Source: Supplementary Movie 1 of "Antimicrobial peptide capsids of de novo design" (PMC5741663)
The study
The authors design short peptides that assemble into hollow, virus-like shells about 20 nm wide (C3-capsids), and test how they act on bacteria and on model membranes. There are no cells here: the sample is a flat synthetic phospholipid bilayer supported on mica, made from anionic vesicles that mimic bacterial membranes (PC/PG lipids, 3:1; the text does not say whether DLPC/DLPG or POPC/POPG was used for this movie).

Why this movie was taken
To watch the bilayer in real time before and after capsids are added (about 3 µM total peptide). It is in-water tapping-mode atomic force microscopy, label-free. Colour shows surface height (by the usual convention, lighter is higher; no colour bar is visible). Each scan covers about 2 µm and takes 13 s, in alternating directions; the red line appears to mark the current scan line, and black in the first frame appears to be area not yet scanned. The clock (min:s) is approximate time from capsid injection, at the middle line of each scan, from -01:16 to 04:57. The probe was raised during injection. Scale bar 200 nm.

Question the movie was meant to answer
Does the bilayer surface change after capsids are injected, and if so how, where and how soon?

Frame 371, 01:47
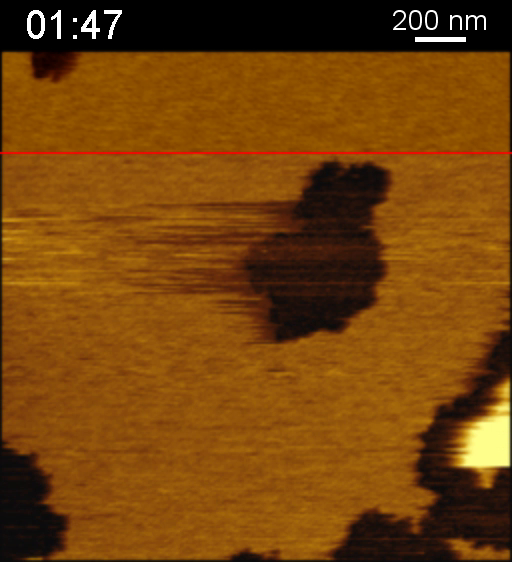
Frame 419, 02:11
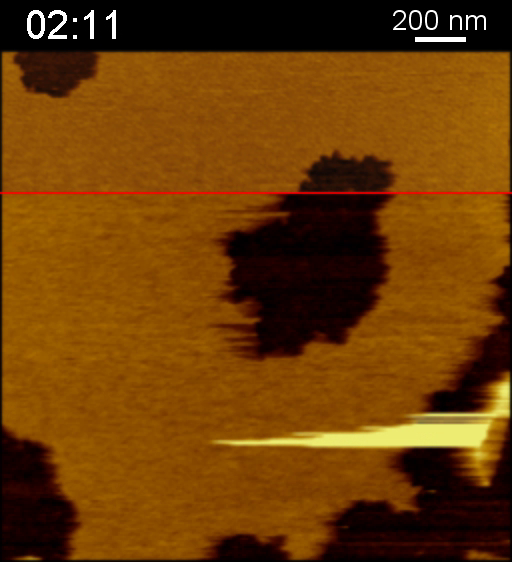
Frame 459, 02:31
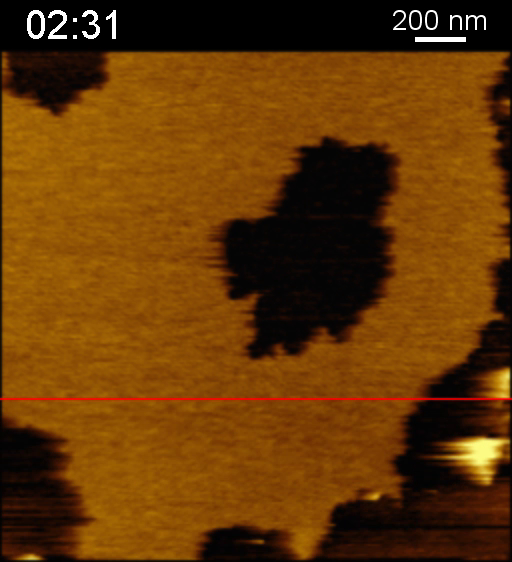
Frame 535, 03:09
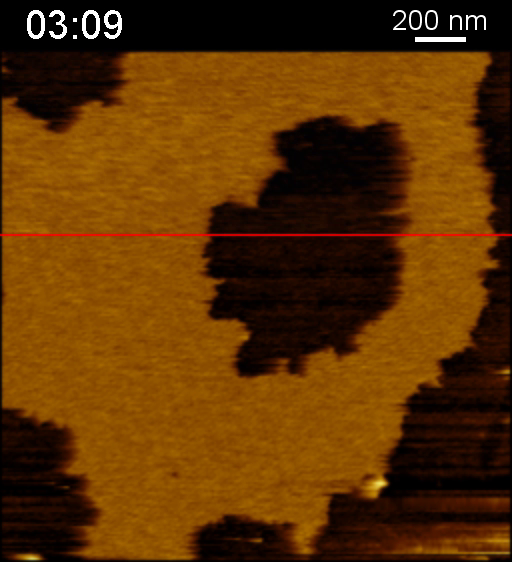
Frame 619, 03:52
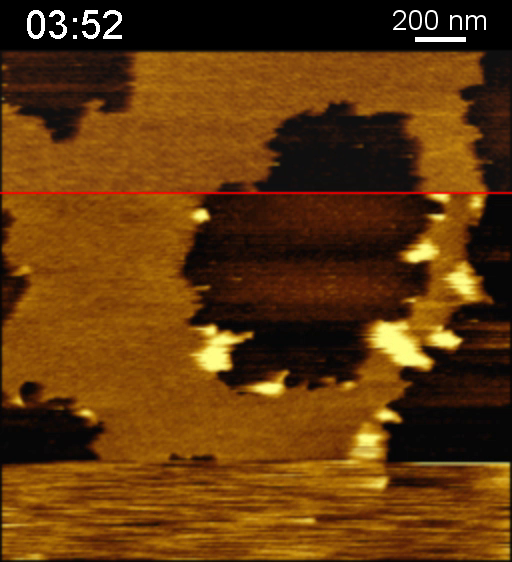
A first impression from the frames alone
The vanished raised body seems to leave a lower 'ghost' patch in the final floor. Seen: from about 04:35 (frame 706) to the end, an elongated patch at this field edge stays slightly lower than the surrounding floor. It is roughly 200 nm long and up to about 100 nm wide within the view. It recurs over passes and roughly overlaps the place where the tall body stood at 01:45-01:56 (frames 367-388), although that body was gone by about 02:50. Inference: the surrounding floor may not be bare mica but may carry a thin residue of peptide, lipid or both, while the aggregate kept its own footprint clear. If so, the notes' reading of the end state as probably mica is too simple. Alternatively, a substrate pit or contaminant was there from the start and caused both the speck and the first hole. The notes do not mention this patch. A difficulty for shielding is that floor exposed much later does not stay equally low.

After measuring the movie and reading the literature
A small low patch stays under vanished debris
In one movie of a peptide stripping a membrane off mica, a small curved patch stays about 0.3 nm low inside the much larger area where a tall clump had stood, while most floor bared late in the movie starts low and rises over the next 13-40 seconds, so the final floor may not be bare mica, although nothing shows that the clump made the patch.

The first reader proposed that a vanished tall body left a low "ghost", because a thin film coats the floor everywhere else. The test that the body needed came out against it. The whole area it occupied is not low at the end (median 0.00 nm), only 23% of it is, and none of three other, smaller, tall sites left a low patch. There are no raw heights, phase images or scratch tests, so no film can be identified.

The patch itself is real. It is a crescent about 270 by 65-80 nm, roughly 0.3 nm low in 9 of 9 passes from about 02:50, in both scan directions. It lies beside a dot near the pre-injection speck and the first hole, so a fixed flaw in the mica is the leading single explanation. Against that, the pre-injection bilayer shows no dip there, to about 10-15% of the later depth, which counts only if the bilayer follows such gentle relief.

The film idea fares better than the shielding idea. Floor bared late in the movie is usually lower than nearby older floor when first seen: 55 of 58, 89 of 93 and 73 of 99 small areas in three intervals. Most then rise: 47 of 58, 82 of 93 and 60 of 99. The middle group goes from -0.26 to -0.09 nm. The same masks moved onto old floor give values near zero, and the crescent keeps its depth meanwhile, so a change of display gain is unlikely. The low zone follows the lost membrane's outline and shows in the published 04:20 panel.

Several results go the other way. Fewer than half of the areas end within 0.05 nm of old floor (28 of 58, 23 of 93, 41 of 99). One strip stalls near -0.18 nm. The third interval is weak, and early passes are inconclusive. One of 299 placebos at frame 675 reached -0.24 nm. At frame 675 the crescent was higher than fresh floor in its rows, so the two are not shown to share a bare level, although by frame 725 fresh floor had nearly reached old floor and the crescent had not.

What is seen: one lasting crescent, and late-bared floor that rises. What is untested: whether the rise is peptide, lipid, a charge effect or partly image levelling, and what made the crescent. Cationic peptide sticking to mica would be ordinary. The nearest paper opened, PMC8465339, reports aggregates left on mica and holes becoming shallower over an hour or more. Floor height graded by time since baring is what remains new, in one movie. The source paper mentions neither patch nor film.

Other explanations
1. Fixed feature of the mica, e.g. a shallow pit or step (about 40%, now the leading single reading of the crescent). For: constant depth and place in 9 of 9 passes, a speck and the first hole beside it, and no match to the body's shape. Against: not seen through the pre-injection bilayer, limit about 10-15% of its depth; this assumes, untested, that the bilayer follows such relief.
2. Contaminant or non-adsorbing spot on mica (about 18%; overlaps the gap reading but needs no body). For: persistent dot next to it.
3. Scan, levelling or compression artefact: about 5% for the crescent, about 25% for the floor rise. For: plane or bow fitting was applied to images, the right strip stalls, and one placebo of 299 reached -0.24 nm at 675. Against: irregular outline followed, same low zone in the authors' 04:20 panel, both sides of the field show it (x>300: -0.26 to -0.09; x<=300: -0.26 to -0.08 nm).
4. Freshly bared mica relaxing electrostatically or mechanically, with no deposit (about 20% for the floor rise): not excluded.

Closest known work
Nearest: PMC8465339 (opened, passages). Same: peptide removes a bilayer from mica and leaves peptide-lipid aggregates on it; indolicidin holes get shallower (5 to 4 to 3 nm, smooth by 153 min). Differs: minutes to hours, the change is in hole depth, no comparison of floors bared at different times, no lasting low patch. PMC10672887 (opened, passages): CM15 holes of 2.2-3.7 nm, floor called mica from phase contrast; no floor change with time. PMC12735085 (opened, passages): Pep-1 rims ~1 nm high and rim particles; no floor film found in the passages read. PMC8219408 (opened, passages): half-depth fractal ruptures; no floor film. Left as new: only the floor height graded by time since baring, in one movie, and one unexplained lasting patch.

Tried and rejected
Noise: rejected (9 of 9 passes). First appearance at 04:35: rejected. Footprint of the body: came out against, whole footprint median 0.00 nm, 0 of 3 other tall sites low. My earlier statements that fresh floor starts as low as the crescent and then catches up everywhere: withdrawn. My shift-optimised depths leaned deep and are replaced by fixed-mask values. Pit seen through the pre-injection bilayer: not detected, injection control worked. Lower roughness in the crescent: not relied on. Filling in early passes: inconclusive, one script there crashed partway and was fixed in a check.

